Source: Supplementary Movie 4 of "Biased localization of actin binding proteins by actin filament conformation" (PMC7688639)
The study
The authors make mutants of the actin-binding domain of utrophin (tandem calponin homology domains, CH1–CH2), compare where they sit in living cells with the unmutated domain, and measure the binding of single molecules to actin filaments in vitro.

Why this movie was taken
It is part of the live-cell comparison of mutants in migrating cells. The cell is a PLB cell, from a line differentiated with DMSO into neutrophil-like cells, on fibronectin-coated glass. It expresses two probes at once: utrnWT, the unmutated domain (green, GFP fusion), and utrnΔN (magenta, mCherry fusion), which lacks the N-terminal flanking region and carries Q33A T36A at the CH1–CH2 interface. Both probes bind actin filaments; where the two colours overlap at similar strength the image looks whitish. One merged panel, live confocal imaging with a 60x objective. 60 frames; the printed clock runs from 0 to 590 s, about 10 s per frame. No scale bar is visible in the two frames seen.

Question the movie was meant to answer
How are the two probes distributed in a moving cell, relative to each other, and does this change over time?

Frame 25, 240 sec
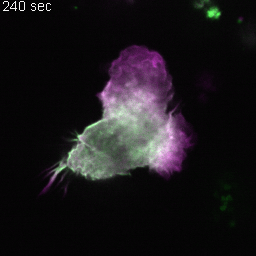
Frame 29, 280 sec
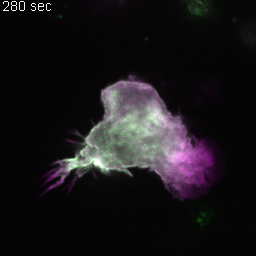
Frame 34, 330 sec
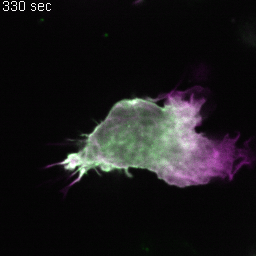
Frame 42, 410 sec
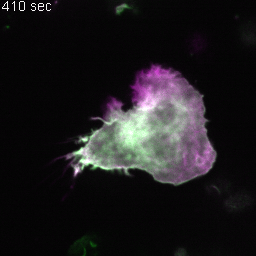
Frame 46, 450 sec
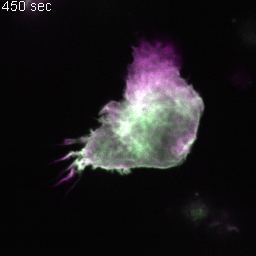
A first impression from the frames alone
Long-lived fibres keep utrnΔN-rich tips and mixed or utrnWT-rich bases: a possible diffusion-and-capture gradient. Seen: the base-to-tip order persists at the rear for minutes and is rebuilt independently on the right flank from about 520 s. Tips should be the oldest ground contact, so a simple rule that old actin is utrnWT-rich fails unless tip actin is renewed. Inference: in a thin fibre fed only from the cell, the longer-bound probe could be captured near the base while the faster-exchanging one reaches farther. The same supply limit, with rearward actin flow, could deplete utrnWT from lamellipodial tips. Known: slowly dissociating actin probes can be swept rearward by actin flow. Bundling, tension or bound proteins could also set the gradient.

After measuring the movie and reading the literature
Mutant probe outreaches normal probe toward fibre tips
In one neutrophil-like cell and one HeLa cell, a shortened utrophin probe reaches nearer the tips of thin cell fibres than the normal probe does, for a reason these movies cannot decide.

What cannot be tested comes first: these movies contain no bleaching, tag swap or actin speckles, so the cause of the pattern stays open. What can be counted is the pattern itself, in one PLB cell and one HeLa cell.

In the PLB cell utrnΔN gains on utrnWT with distance from the body, from log2 0.30 to 2.52 at the rear and from 0.31 to 1.79 on the flank. Tips exceed bases in 38 of 38 measurable rear frames and 7 of 7 flank frames, and the rise survives matching for brightness. The channels are aligned within 0.15 px. Some results run the other way: the rise is weak in the brightest pixels, one rear strip shows the lead in only 75% of frames, and the faint flank threads of frames 51-52 do not have it.

The fibres are not simply old remnants. In the one flank fibre traced, the bright front advances about 20 px in 40 s, then buckles and shortens, with utrnΔN leading in 8 of 8 frames. Two rear strips show similar cycles. This undercuts the premise that the tips of bright fibres hold the oldest actin, but filling of an older tube or a focus change is not excluded.

The HeLa cell with the same probes repeats the order for 870 s. Other mutants do not settle it: Movie 1 looks similar by eye but measures flat, Movie 2 shows no rise, Movie 7 a weak one. Two small utrnWT/utrnWT HeLa panels lack evident magenta tips, by eye only.

I lean to utrnWT being poor on newly built actin (about 45%), as at lamellipodia. Diffusion and capture, aided by actin flow, remains open (about 30%). The delayed arrival of utrnWT fits both. The kinetics disagree: in vitro utrnWT dwells longer on average, 1.1 against 0.8 s; in cells utrnΔN dwells slightly longer.

The paper shows the front-rear bias (Fig. 1e,f) and discusses filament state and flow, but I found no account of thin fibres in the parts read. In the nearest other paper opened, three actin labels with different targets fell off equally along filopodia, and probe kinetics were favoured over filament state. That leaves as new only the separation of this probe pair from base to tip, in two cells. It is a modest extension of the source's own theme.

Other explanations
1. DIFFUSION AND CAPTURE or flow-limited supply of utrnWT (about 30%). For: utrnWT catches up within 10-20 s at fixed places; mean dwell in vitro 1.1 s for utrnWT against 0.8 s for utrnΔN. Against: in cells utrnΔN dwells slightly longer, though measured in Y27632-treated HeLa cells and not in fibres; without flow, reversible binding should even out, whereas HeLa fibres keep the order for 870 s (inference). With retrograde flow it stays open. 
2. BOUND PROTEINS, BUNDLING OR TENSION along the fibre (about 15%). For: the paper discusses cofilin, drebrin and myosin changing binding. Against: no marker here. Overlaps with the best explanation. 
3. TAG, DISPLAY OR TIMING ARTEFACT (about 10%). Against: equal-brightness bins, shift at most 0.15 px, lead kept on shortening; two utrnWT/utrnWT HeLa panels without evident magenta tips, except where one overlaps a magenta neighbour, by eye only. For: display scaling unknown; GFP and mCherry never swapped in PLB. 
4. OLD STATIC RETRACTION FIBRES with oldest actin at the tips: weakened by the kymographs for the bright fibres, not excluded for faint threads.

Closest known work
PMC7688639 (source, opened): same probes and the same front-rear bias; does not describe thin fibres in what I read. 
PMC10976963 (DARPin actin labels, opened): nearest other paper. Same: says utrophin domains label filopodia and lamellipodia poorly, and that faster exchange favours dynamic actin; arresting actin moved a slow probe to the edge. Differs: three labels fell off equally along filopodia, which goes against a general rule that any two probes separate there, and utrnΔN was not tested. It supports the kinetic rival rather than my preferred reading. 
PMC11058685 (Shot CH1, distinct F-actin; opening only, not opened). PMC4939473 (diffusion in filopodia; opening only, not opened). 
LEFT AS NEW: only the base-to-tip separation of this probe pair, in 1 PLB and 1 HeLa cell.

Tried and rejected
Dim-pixel colour: rejected by brightness-matched bins, with a weak rise left in the brightest pixels. Misregistration: at most 0.15 px. Exposure delay: not supported, since the lead persists on shortening. Failed or adverse: distance measurement in Movies 1 and 2 shows no rise; speed correlation was 0.59 on one rear strip and not computable on the other; no flow speed from kymographs. Searches did not return the convection-bias, steric-regulation or actin-tool comparison papers, so absence from print is weakly tested.

